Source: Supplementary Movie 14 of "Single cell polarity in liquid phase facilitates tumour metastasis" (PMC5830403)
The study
The authors examine how ezrin, a protein linking the plasma membrane to actin, is distributed in single tumour cells that are detached and in suspension, and test whether this distribution matters for attachment, transmigration and metastasis.

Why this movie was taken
It is part of the live imaging of attachment. A human SkMel2 melanoma cell stably expressing ezrin-GFP was detached with EDTA, kept in suspension for 1 h, then seeded onto a confluent layer of human umbilical vein endothelial cells (HUVEC) pre-treated with TNF-alpha; no HUVEC label is described. Only ezrin-GFP is described as imaged; the colours (black, red, yellow, white) appear to be an intensity scale, but this is not stated. Left: top view (x-y). Right: side view (x-z, z pointing up), both reconstructed from confocal stacks of 50 sections over 25 µm. One stack per minute, starting directly after seeding; the printed number runs from 0 to 59, consistent with minutes. No scale bar.

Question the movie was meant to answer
Where is ezrin in the cell, relative to the surface beneath it, and does this or the cell's shape change over time after seeding?

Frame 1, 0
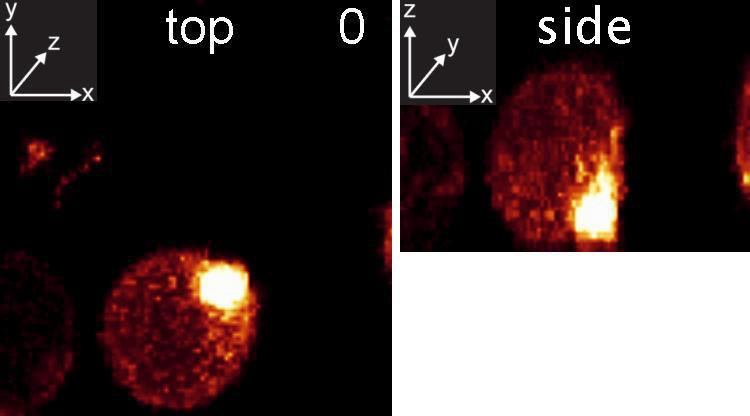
The system is a melanoma cell that has just settled onto an endothelial layer, a stand-in for a circulating tumour cell meeting a vessel wall. Ezrin ties membrane to cortex: in other cells, PIP2 binding and C-terminal phosphorylation open the protein, so that its FERM domain holds the membrane and its tail holds F-actin. TNF-alpha normally makes endothelial cells display adhesion molecules such as VCAM-1 and E-selectin, giving the tumour cell something to grip. The HUVEC are unlabelled, so their surface must be inferred to lie near the floor of the side view.

The cell is still unspread and already strongly polarised. Its body is rounded and tall, as expected of a cell without established adhesions, and ezrin-GFP is concentrated in one compact cap at its edge, with only weak, grainy signal elsewhere. Because this is the first stack, the cap probably formed during the hour in suspension rather than in response to the endothelium. From the side it sits low on one flank, close to the presumed contact, with a weaker extension running upward. The cap is saturated, so its internal structure is hidden, and GFP reports ezrin's location, not its activation. The movie can now test whether the cap stays at the contact as the cell attaches, and whether the cell spreads.

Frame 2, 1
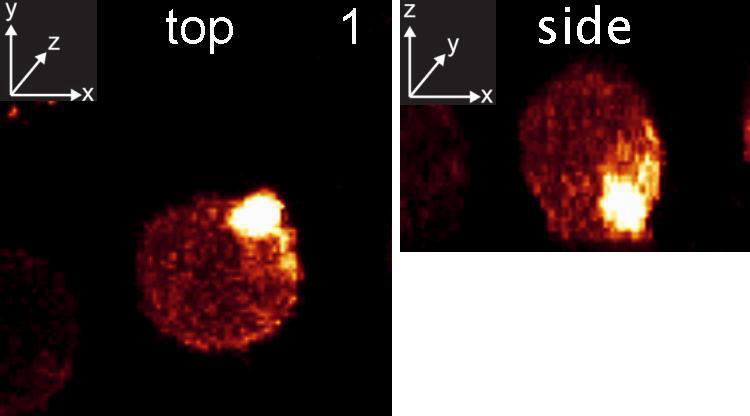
The cell is not yet firmly held by the endothelium: within one minute it shifts sideways by a little under half its own diameter, while the dim neighbouring cell stays almost in place, so this is not simply the stage moving. The cell body remains round and tall, with a narrow base and no protrusion leading the way. Passive drift on weak or absent bonds is therefore more likely than crawling, which in adherent tumour cells is usually far slower.

The ezrin-rich pole travels with the cell. It stays low on the same flank and turns only slightly, so the cell has slid or drifted rather than rolled over. That fits ezrin being held in a stable cortical domain, though the cap now bulges a little beyond the body outline, and weaker ezrin-GFP signal is more distinct along the adjoining flank. Whether this reflects cortical rearrangement or only the small turn is unclear. Nothing yet shows the cap acting as an anchor.

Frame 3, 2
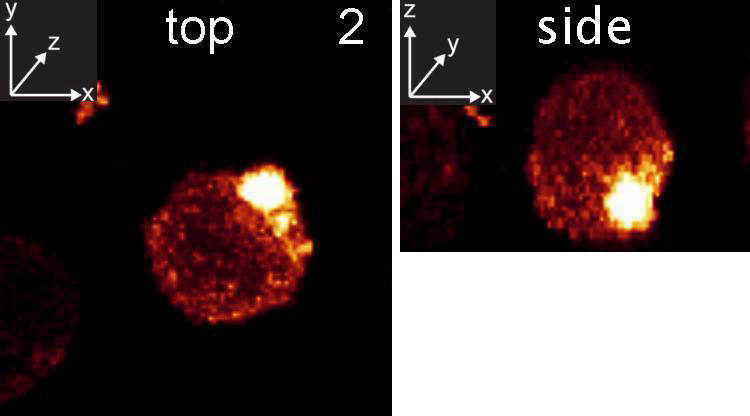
The melanoma cell is still loosely held, but its movement is slowing: it shifts by roughly a sixth of its diameter, against nearly half in the minute before. The dim neighbour moves the same way by a smaller amount, so part of this shift is probably shared drift of the sample or medium. The cell has not begun to spread. From the side its underside is now more rounded than the flat-looking base of a minute ago, so that earlier shape was not the start of a stable adhesive contact.

The ezrin-rich pole moves with the body and does not turn measurably, staying low on the same flank, as expected of a domain fixed in the cortex. Beside it, the weaker ezrin-GFP signal has broken into a patch and a short spur beyond the cell outline. This suggests local remodelling of ezrin-bearing membrane folds or a small protrusion, though one frame cannot show whether it lasts or grips the endothelium.

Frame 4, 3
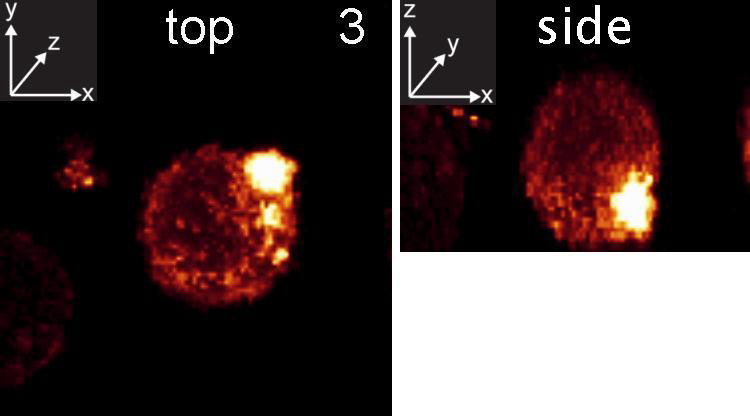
The melanoma cell is settling but not yet spreading. It shifts by only about an eighth of its diameter, and roughly half of that is shared with the dim neighbour, so its own sliding has fallen to a small amount. It stays tall and round with no flattened skirt. In the side view its top and underside both sit slightly lower, which could mean closer contact with the endothelium or slight focus drift.

The ezrin-rich pole remains low on the same flank. The cap and the weaker patches beside it have all turned the same way by roughly ten degrees or more. This fits a small rotation of the whole cortex, with ezrin carried along, better than ezrin flowing through it. The short spur no longer projects beyond the outline, and a compact ezrin spot lies inside the edge nearby. The spur was therefore probably a transient fold or protrusion that retracted, or was turned out of profile, rather than a lasting grip.

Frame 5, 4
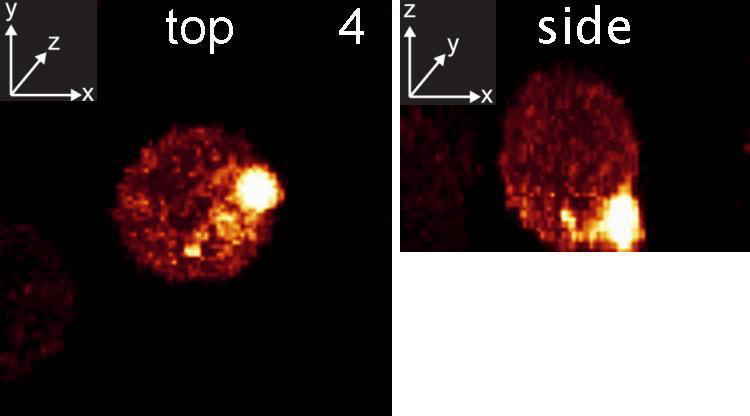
The melanoma cell is still free to turn, so any bonds to the endothelium are not yet holding it in place. It shifts by about a fifth of its diameter while the dim neighbour barely moves, so the slowing noted earlier was not lasting arrest. Its outline stays round and its footprint no wider, so there is no spreading.

The ezrin-rich cap swings about 30 degrees around the cell edge, in the same sense as before. The weaker patches turn the same way, but some further, and now lie inside the outline. In the side view the cap sits lower, reaching the bottom of the stack, with another ezrin spot low beside it. The whole cortex has therefore probably turned and tilted, bringing the ezrin-rich side nearer the endothelium. Fluid movement or a weak tether could do this; ezrin flow within the cortex is less likely but may explain the patches' uneven shifts. A horizontal seam suggests the cell moved during the scan, making the tilt approximate.

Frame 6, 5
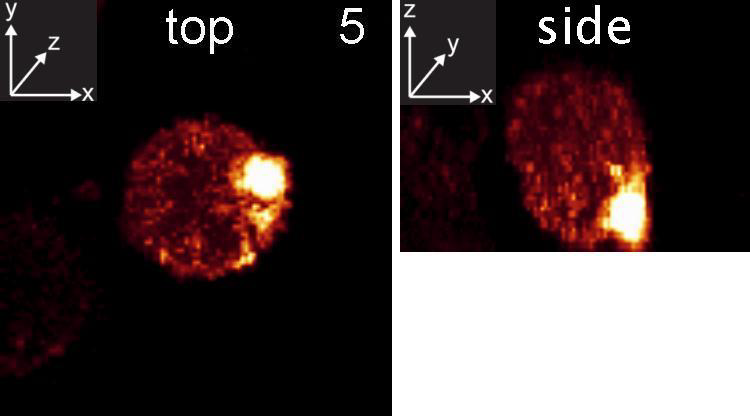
The melanoma cell has almost stopped sliding, but its body is probably still turning. It shifts sideways by under a tenth of its diameter. The dim neighbour can no longer serve as a fixed reference, because it is starting to spread: its near edge advances while its far edge stays put. It is probably another melanoma cell with less ezrin-GFP. The ezrin-rich cap turns less than 10 degrees and stays low, close to the presumed endothelial surface.

The weaker ezrin patches move much more. They leave the underside for the cell edge below the cap in the top view, while the low spot seen from the side is gone and another lies just above the cap. If these are the same patches, they have swung 35–45 degrees while keeping their distance from the cap. That fits the cortex pivoting around the cap better than ezrin flowing toward it, though patches dissolving and reforming remains possible.

A weak tether near the cap would allow such a pivot, but so would chance rotation about that axis. The cell remains tall and round, without spreading.

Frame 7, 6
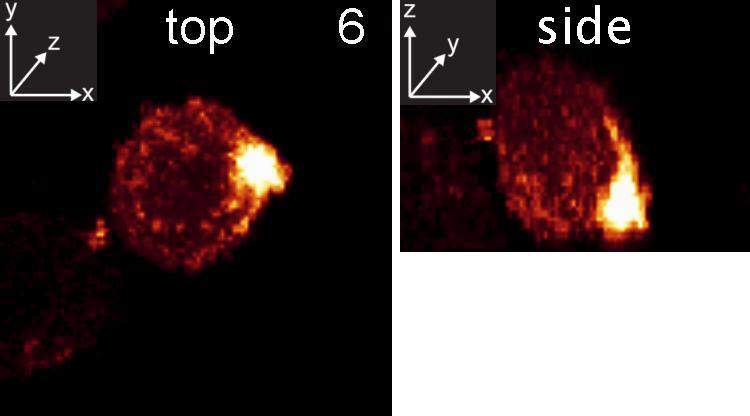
The melanoma cell is changing shape for the first time: its ezrin-rich pole has become a pointed corner, with the rounded body tapering toward it. The body's centre shifts away by roughly a tenth of its diameter while the tip hardly moves. The neighbour's far edge stays almost still, so shared drift does not explain this; its near edge keeps advancing because the neighbour itself is spreading onto the endothelium. A bond near the cap that resists the body's movement would produce such a teardrop, as would a local protrusion; turning of an already bulging pole into profile remains possible.

Ezrin is also arranged differently. From the side, a tapering streak runs up the flank from the cap, whose base now juts slightly outward. The weaker edge patches lie nearer the cap in a more continuous band, which weakens the simple rigid-pivot reading and suggests some cortical remodelling, though tilt could contribute.

The footprint shows no flattened skirt, so this cell lags behind its neighbour in attaching. A small spot between the two cells, at mid-height, could be a membrane fragment or a contact.

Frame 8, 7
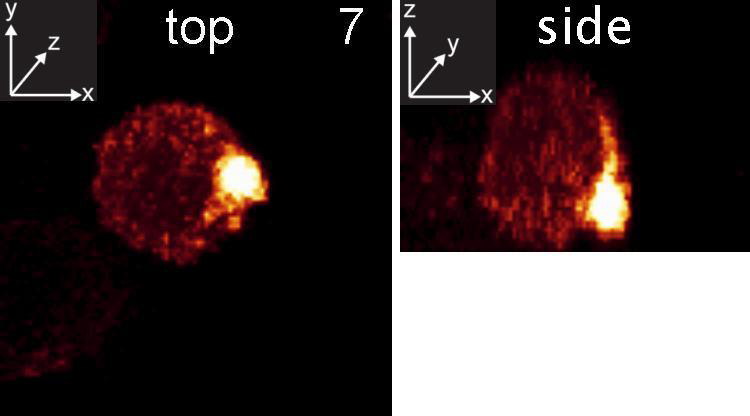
The melanoma cell gives up most of its teardrop shape and rounds up again, so the possible tether at the ezrin-rich pole did not hold. Body and cap shift the same way by about a tenth of a cell diameter or slightly more, without a matching shift of the dim neighbour, so the pole is carried along rather than staying put. This weakens the anchoring reading at clock 6; a brief bond that let go, or a transient protrusion, remains possible.

From the side, the cell is lower and more dome-like, with its widest part nearer the presumed endothelium. That could be early settling onto the contact or the leaning body tipping upright; there is still no flattened skirt.

Ezrin stays low on the same flank, its upward streak persisting, while the outward jut at the base is gone. The edge band has broken into short patches beside the cap, suggesting local cortical remodelling or a small turn. The spot between the cells has vanished, so it was no lasting contact at that level.

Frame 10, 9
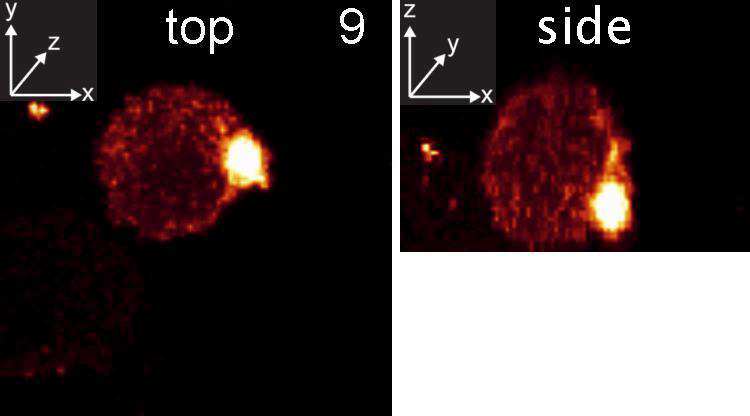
The melanoma cell is still not held by the endothelium. It ends about an eighth of its diameter from where it was, but it got there by moving one way and then partly back. That path fits passive wobble on weak or absent bonds better than directed crawling. In the second minute, a small bright fragment nearby shifts in nearly the same direction and by a similar amount as it sinks, while the dim neighbour does not clearly follow. Local fluid movement may therefore be carrying the cell.

The cell has not spread. Its widest level is back near mid-height and its underside is narrower, so the dome shape at clock 7 was not lasting settling.

The ezrin-rich pole moves with the body, barely turns and stays low on the same flank. The separate patches beside it have faded, leaving a thin ezrin-GFP rim, and the cap is longer along the edge. Patches may have merged into the cap, but dispersal or a slight tilt is equally possible. A small pointed corner persists on the cap, suggesting a stable membrane fold rather than a grip.

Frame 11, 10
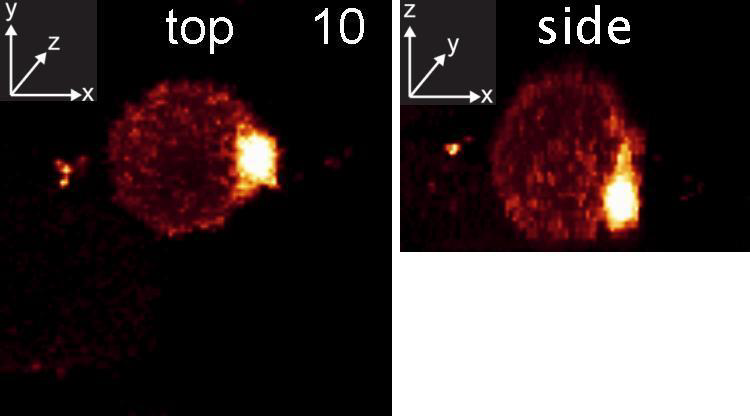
The melanoma cell is steadier but still not spreading. It shifts by less than a tenth of its diameter, toward its ezrin-rich side. The dim neighbour's near edge advances the same way, but mainly because that cell is spreading: since about clock 5 its visible area has roughly doubled and it has become lower. The endothelium can therefore be gripped at this time, and the delay is particular to this cell. The bright fragment nearby travels nearly half a cell diameter in a different direction. This weakens the clock 9 suggestion that one local flow carries both, though a small floating particle would also be moved more easily than a settled cell. Resistance from weak bonds is possible but not shown.

The ezrin-rich pole keeps its orientation and low position, and its small corner persists. The streak running up the flank is now thicker, brighter and more continuous with the cap. Ezrin is probably accumulating in adjoining folded membrane, or a slight turn has brought that region into line. Faint specks beyond the cap could be drifting fragments; nothing shows the cell shedding them.

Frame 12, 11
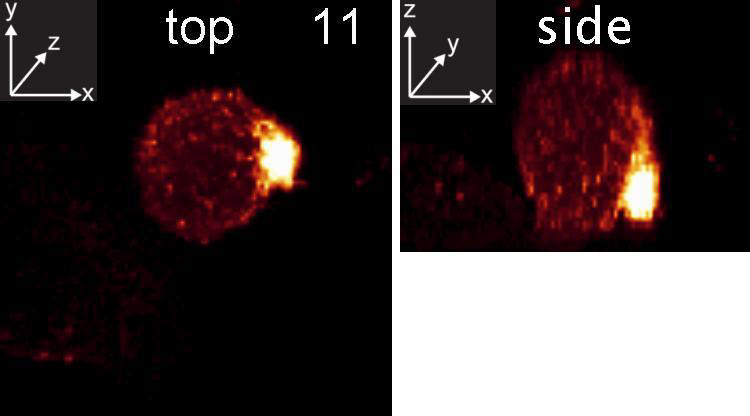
The melanoma cell slips again, so the steadiness a minute ago was not attachment. It shifts by roughly a sixth of its diameter toward its ezrin-rich side, with body and cap moving nearly equally. The dim neighbour moves less and in a different direction, so shared drift does not explain it all. Faint specks beyond the cap move much as the cell does, which brings local fluid movement back as a likely cause.

From the side, the cell becomes taller and slightly narrower. Its top and cap both rise, while the body still reaches near the floor on a narrow base. Loosely held, it may be lifting or tipping; upward focus drift or movement during the scan could add to this. It is not spreading.

The ezrin-rich cap stays on the same flank, low but no longer the lowest part, with a notch between it and the body's base. The streak now follows the flank farther up, and the corner has become a fine spur, consistent with a small turn or remodelled membrane folds, not a demonstrated tether.

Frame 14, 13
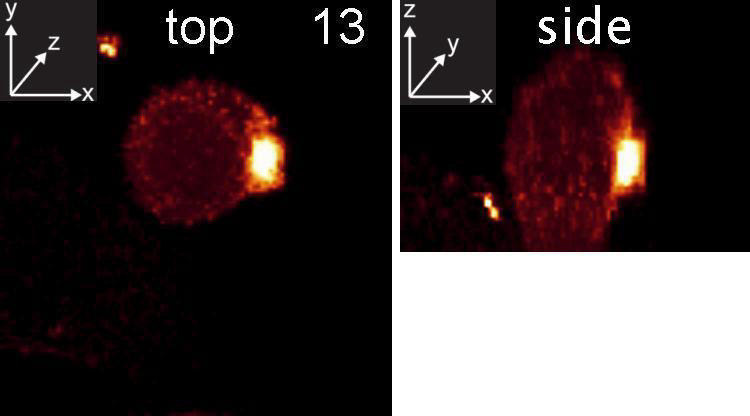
The melanoma cell's ezrin-rich pole starts to leave the presumed endothelium. The cap rises in both minutes and ends near mid-height, while the body's top and widest level do not rise with it. The upper part of the streak climbs by a similar amount, which fits the cortex turning as a unit. Tipping of a loosely held cell would do this, as would cortical flow carrying cap and streak together; either weakens the idea that the cap was an early anchor.

The cell shifts by about a tenth of its diameter, but bright spots on the flattened neighbour's edge move much the same way, so most of this is probably shared drift and the cell itself is nearly still. Below, the body now reaches the floor of the stack as a column whose base is about twice as wide as at clock 11. The top does not sink, so this is probably the start of a contact rather than simple lowering, though there is still no flattened skirt.

The cap is more compact, its spur is gone, and its ezrin-GFP signal has fallen by about a quarter while the body stays nearly constant. Part of its ezrin may be leaving; weaker detection higher in the stack could also contribute.

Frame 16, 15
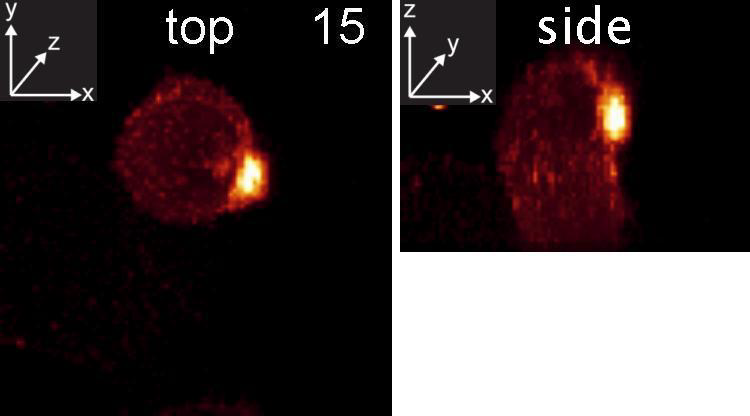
The melanoma cell carries its ezrin-rich pole away from the presumed endothelium. In the side view the cap climbs in each minute, from near mid-height to the upper third, a rise of about a fifth of the visible cell height, while the cell's top stays level. The streak above it shifts toward the apex. The cap also swings about 10–15 degrees around the edge in the top view, mostly in the second minute. This argues against the cap gripping the endothelium now.

Two mechanisms remain open. A loosely held cell could roll, turning its cortex as a unit, and the body does still wobble toward the cap and back. But its base keeps broadening as the cap climbs, which suggests the lower cortex is already bonding; the cap would then be moving over a held cell by cortical flow. The faint new ezrin line beneath the cap could be its trail, or a fold turned into view. In a companion recording, a SkMel2 cell on plastic moves its pole from flank to top while its spread base stays in place, so flow is a real option. There is still no flattened skirt.

The cap loses about a third of its remaining ezrin-GFP signal in these two minutes, and nearly all of its saturated core. The body does not dim, so bleaching is unlikely to be the main cause; ezrin leaving the pole or weaker detection higher in the stack could be.

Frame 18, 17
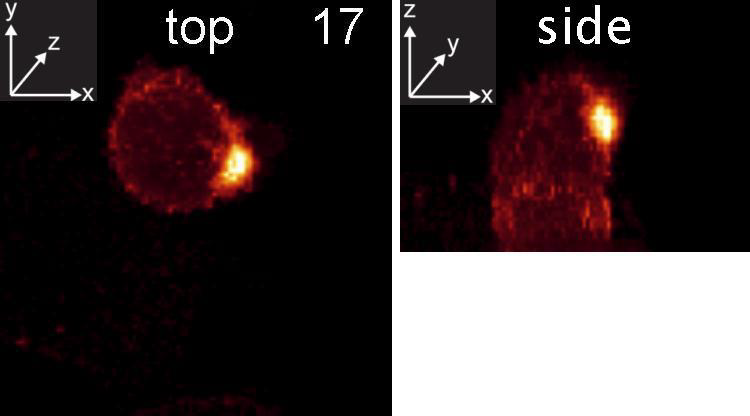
The ezrin-rich pole stops climbing. It stays in the upper third of the side view, and the small final drop of the cap is roughly matched by the cell's top. The melanoma cell still shifts about an eighth of its diameter, away from the cap, while a speck in the dim area alongside barely moves, so firm attachment is not shown.

Its base goes on broadening, mainly on the side away from the cap, until the lower flanks are nearly vertical over a base about as wide as the body. Ezrin-GFP is clearer along these flanks, with a grainy band above. Settling of the lower cortex onto the endothelium could explain this, but the band may be a seam from movement during the scan. The outline also loses its roundness, with a blunt corner at the edge well away from the cap. A faint, ezrin-poor lobe projects beside the cap in the top view, probably matching weak signal low beside the base from the side. It could be a bleb, a first spreading protrusion or a drifting fragment.

The cap's total signal now changes little, so the loss during its climb has largely stopped.

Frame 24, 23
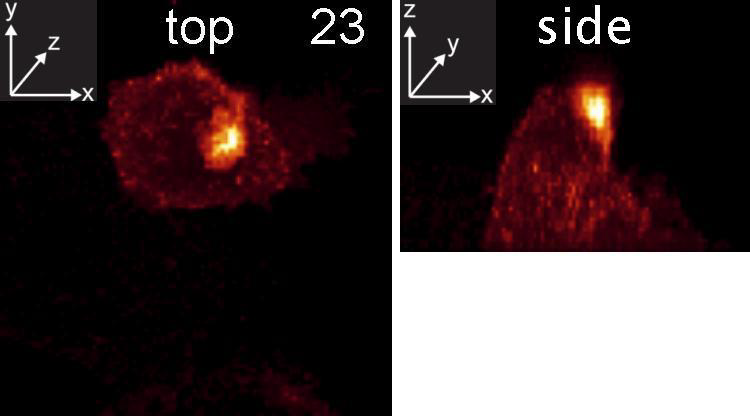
The melanoma cell now attaches and spreads, mainly on its ezrin-rich side. The faint lobe seen at clock 17 grows into a thin, ragged sheet sloping to the floor of the side view, which makes it a spreading protrusion rather than a bleb or drifting fragment. It lengthens mostly by clock 20; more strongly labelled cell body then fills in behind it, turning the column-like base into a lopsided cone. The opposite edge stays almost in place, so extension rather than sliding widens the cell. The round outline also becomes angular, as expected if adhesions pull on it locally. Actin polymerisation probably drives the sheet, as in other spreading cells.

Ezrin-GFP is weak in this protrusion. The cap remains compact near the cell's top, away from the presumed contact, and now lies inside the widened footprint. Part of this comes from the base growing past it. The cap also moves itself: between clock 19 and 20 it slides along the cell's shoulder by about a sixth of a diameter while the body and the root of the sheet stay in place. That favours cortical flow over rolling, now that the cell is held. Attachment therefore proceeds with the ezrin pole facing away from the endothelium.

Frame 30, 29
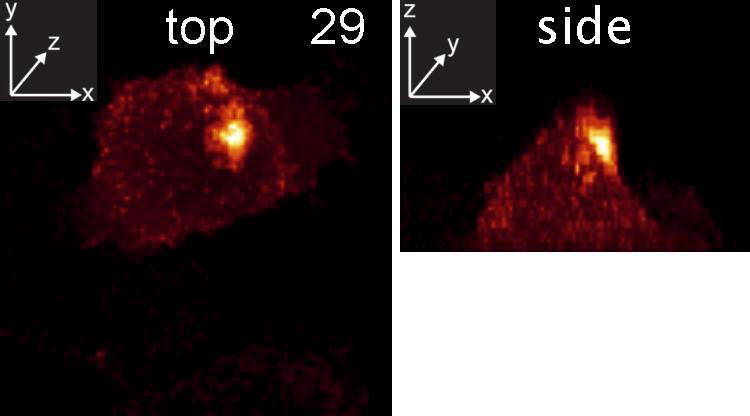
The melanoma cell opens a second spreading front and flattens, so attachment is now well established. A weakly labelled protrusion appears about clock 25 on the side roughly opposite the first sheet and lengthens over the next minutes, with the cell body following. The first sheet persists but gains little length. The cell margin between the two fronts becomes nearly straight, as expected of cortical actomyosin under tension between adhesions, though neither is labelled.

From the side, the dome's shoulder collapses into a slope and the apex sinks by about a seventh, leaving a broad cone. Focus drift could add to the sinking but not to the wider footprint.

The ezrin-rich cap sinks with the apex yet stays compact near it, not at the presumed endothelial contact. A weaker ezrin strand linking it to the nearby cell edge strengthens, then breaks into patches by clock 29, probably remodelling membrane folds. Spreading therefore precedes any clear dispersal of the cap.

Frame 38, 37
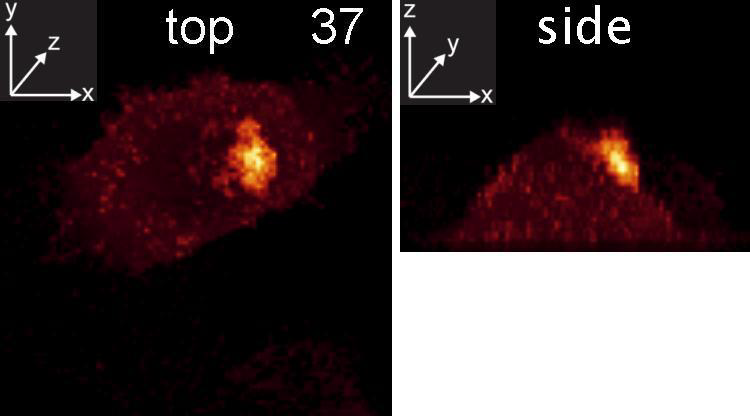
The melanoma cell keeps flattening onto the endothelium, and its ezrin cap begins to loosen without moving down to the contact. In the side view the apex sinks gradually by about a sixth and becomes a blunt shoulder, while the body widens at both fronts. More of the cell body fills in behind the first sheet, which develops fine, ragged edges. The margin between the fronts stays nearly straight, as expected of sustained tension.

The cap's small bright core fades abruptly at about clock 33 and the cap becomes broader and patchier, but its total ezrin-GFP signal hardly changes. Ezrin is therefore spreading out locally, perhaps as membrane folds open, rather than being lost or bleached. The ezrin strand to the cell edge draws back into a short tail on the cap, so part of this ezrin may be gathered inward, unless its outer end simply dissolved. In the top view the cap moves away from the edge the strand had reached, toward the straight margin, but from the side it stays just beside the apex, at a similar relative height. Cortical flow or body tilt could do this. The spreading fronts remain ezrin-poor.

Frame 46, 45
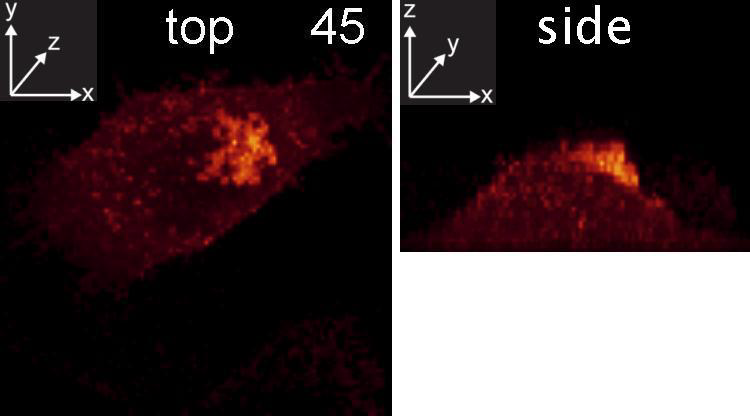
The melanoma cell now breaks up its ezrin cap while it keeps flattening and stretching. After about clock 38 the cap loses its brightest core and splits into an arc with separate patches on the side toward the cell's middle. By clock 45 it is a wider, dimmer, lacy cluster. Its outer edge barely moves, so ezrin is loosening mainly across the upper surface, and from the side a band now covers the blunted top instead of only the shoulder. Neither the cell body nor the neighbour dims as much, so bleaching alone does not explain this. Probably the membrane folds holding ezrin are opening or breaking apart as the cortex stretches; local release of ezrin to the cytosol is also possible.

The apex sinks by about an eighth. Both fronts advance, drawing the cell into a spindle with a tapering end, and fine spikes fringe its edges. Ezrin still does not enrich at the presumed endothelial contact, so the cap's dispersal follows spreading rather than preceding it, though this does not show cause.

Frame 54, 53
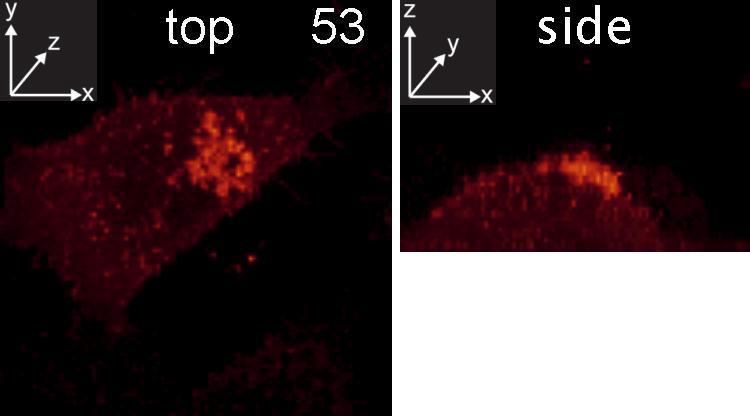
The melanoma cell anchors at a third corner while its ezrin cap keeps thinning. Its second front advances unevenly: by about clock 48 one corner draws out, and by clock 52 it is a narrow point, leaving a concave edge between it and the broad arm beside it. The spindle thus becomes three-cornered, as expected of an actomyosin cortex pulling inward between discrete adhesions. The long edge between the fronts also bows toward the cap.

Ezrin-GFP in the cap dims gradually and opens into a lacy network with small gaps, and from the side a thick wedge becomes a thinner band along the upper slope. The cap covers a similar area, so this is less outward spread than loss of ezrin-rich folds or release of ezrin, with some bleaching possible. Its shift of position is largely matched by the neighbour and is probably shared drift.

The apex sinks by roughly a tenth. Ezrin remains on the upper surface, with no enrichment at the presumed endothelial contact.

